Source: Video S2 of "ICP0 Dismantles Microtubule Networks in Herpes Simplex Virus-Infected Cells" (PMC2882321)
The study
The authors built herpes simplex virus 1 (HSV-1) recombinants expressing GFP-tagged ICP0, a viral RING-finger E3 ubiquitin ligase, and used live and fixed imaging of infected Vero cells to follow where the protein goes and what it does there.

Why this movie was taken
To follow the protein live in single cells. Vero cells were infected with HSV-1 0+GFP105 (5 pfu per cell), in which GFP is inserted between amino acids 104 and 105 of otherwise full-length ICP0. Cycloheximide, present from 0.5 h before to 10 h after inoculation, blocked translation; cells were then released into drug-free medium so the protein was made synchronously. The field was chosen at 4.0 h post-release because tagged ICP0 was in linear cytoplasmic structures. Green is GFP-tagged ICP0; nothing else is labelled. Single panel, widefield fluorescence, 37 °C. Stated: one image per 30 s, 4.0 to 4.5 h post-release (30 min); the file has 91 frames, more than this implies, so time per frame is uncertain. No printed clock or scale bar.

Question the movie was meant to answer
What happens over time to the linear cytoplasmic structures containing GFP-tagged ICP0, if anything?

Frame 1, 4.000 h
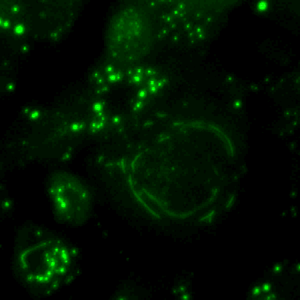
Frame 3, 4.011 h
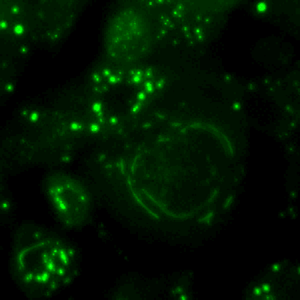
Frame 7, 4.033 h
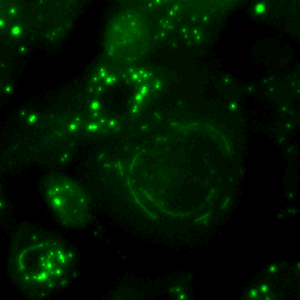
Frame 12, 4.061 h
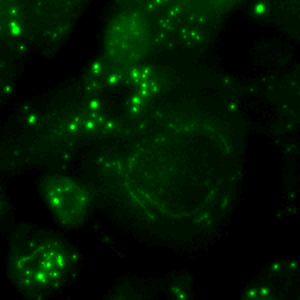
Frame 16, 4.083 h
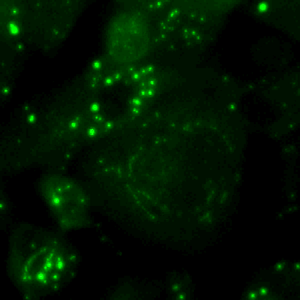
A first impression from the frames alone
ICP0 leaves lines in two cells, and specks in a probable nucleus, within the same few minutes. Seen: the central cell's arcs bead by about frames 12-16, the small compact cell's filament is gone by about frame 20, and the fine specks in the oval body fade by about frame 31 while its diffuse ICP0 rises. These are separate cells and compartments. Chance staggering should spread the losses over the whole half hour, yet all fall in its first third. Inference: either the synchronised release sets a shared biochemical threshold, for example enough ligase activity or a modification that lowers ICP0 self-assembly, or the start of imaging (light, temperature, medium) triggers a general shift from assembled to soluble ICP0. The notes treat line loss and speck loss as separate events. RING-deleted lines persist under imaging in the same study, which argues against light alone, but light acting together with an active RING is still possible.

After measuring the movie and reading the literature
Viral protein lines and specks fade together
In one field, filaments of the herpes protein ICP0 in two cells and fine ICP0 specks in one probable nucleus fade within minutes of each other, but in another field of the same paper three neighbouring cells lost their filaments at three different times, so a shared trigger is not supported, although chance is not proved either.

ICP0 is a herpes simplex virus ubiquitin ligase that gathers first in nuclear bodies and later on bundled microtubules, which it breaks up. The first reader saw lines in two cells and specks in a probable nucleus vanish in the same minutes of Video S2 and proposed a shared trigger. The decisive tests, unexposed fields and varied light, cannot be run on these data.

The losses are real in 3 of 3 named structures. Central-cell lines are half gone by frame 15, the small cell's filament collapses between frames 17 and 19, and speck contrast in the oval halves by frame 15. Focus is not the cause. The claimed diffuse rise is weak, mostly an early step seen across the field, though gaps between specks fill in. Other patches lose texture as late as frames 50-54.

The coincidence is tighter than I first allowed. Three pre-named random events fall within 5 frames in only 0.9-7.4% of simulations, depending on line lifetime. Because they were picked from many structures, the fair figure is higher: 32-96% for any triple among eight. Chance is permitted, not proved.

Against a shared trigger stands the paper's own Figure 5A: in another field of the same virus and protocol, 3 of 3 line-bearing cells lose their lines in three different 10-minute intervals. Same release, same light, different times. Separate hourly counts find lines in 10, 16, 11 and 1% of cells at 3-6 h, so no common clock at 4.1 h. Light alone does not remove RING-deleted lines. Light with an active RING is not excluded: RING-intact lines in Video S1 do shorten, but slowly, keeping 0.82 of their length at frame 21, and that virus and timing differ. Puncta also fall through Video S2, unlike Figure 5A.

The plainer reading is that the field was chosen for lines, which last 10-20 min in the paper, so early loss is expected. Figure 6, fixed at 4 h, shows ICP0 already in globules without time-lapse imaging. Loss of nuclear specks has a precedent: ICP0 disperses nuclear body components and itself. Dimming may contribute, since foci in one RING-deleted nucleus lose 26% of contrast by frame 31.

Seen: three losses in one movie and stagger in another field. Untested: cause, independence and the oval's identity. With five line cells and one oval, no claim about ICP0 in general follows. What remains new is only a coincidence.

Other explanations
1. Imaging (light or medium), with an active RING, shifts ICP0 from assembled to soluble (about 15%). For: tight midpoints; contrast starts falling in the first frames in most patches and puncta decline all through, whereas globules in Fig 5A stay and look larger; in S1, RING-intact lines also decline, 209 px at frame 2, 172 at 21, 108 at 26, 86 at 41, noisy. Against: 3 of 3 Fig 5A cells shared one exposure yet differed in timing; S3 RING-deleted line pixels 21,583 to 22,329; S1 lines keep 0.82 of their length at frame 21, when the main movie's are at about a third, and S1 texture rises 14.1 to 16.8. S1 differs in tag, ICP4 status, release and time, so this is weak evidence. Not excluded.

2. Shared biochemical threshold timed by the release (about 12%). For: tight midpoints, synchronous translation, RING dependence. Against: Fig 5A stagger; 11% of cells with lines at 5 h. A per-cell threshold at varied times is close to the authors' model and is compatible with my reading.

3. Dimming, focus or compression (about 8%, mainly for the specks). For: foci in 1 RING-deleted nucleus in S4 lose 26% of contrast by frame 31 (15.6 to 11.5) and 40% by 61, so up to about half of the oval's 56% fall could be unrelated to dispersal. Against: those foci stay countable, 8 to 11; no blur; oval brightness does not fall. It cannot explain line beading.

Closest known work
PMC2882321 (source, opened in passages): the same line dispersal, plus staggered timing in Fig 5A; no speck loss found. PMC10223204 (opened, passages): nearest for the specks; says ICP0 at ND10 degrades PML and Sp100, dispersing ND10 components 'as well as ICP0 itself', then moves to the cytoplasm. Differs: nothing there on line loss or coincidence in time. PMC3280513 (opened, passages): ND10 proteins at viral genomes, no ICP0 line loss. PMC4092860, PMC4822283, PMC3185544 (not opened; openings only). Left as new: only the near-coincidence of 3 events in one movie, which has no demonstrated cause.

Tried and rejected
First masks were misplaced by the title offset; redone in a check. Oval spot counts were noisy (12 to 8 by frame 31), so contrast was used. Automatic line length merged puncta in the small cell; a window on the left arm fixed this. Late 'line pixels' in the main movie (307-583) are mostly edges of cells and of the oval. Defocus was tested and rejected. Correction to my first draft: I had not run a chance model; run now, it partly goes against my reading. I had also said S1 lines simply last; measured, they decline slowly.

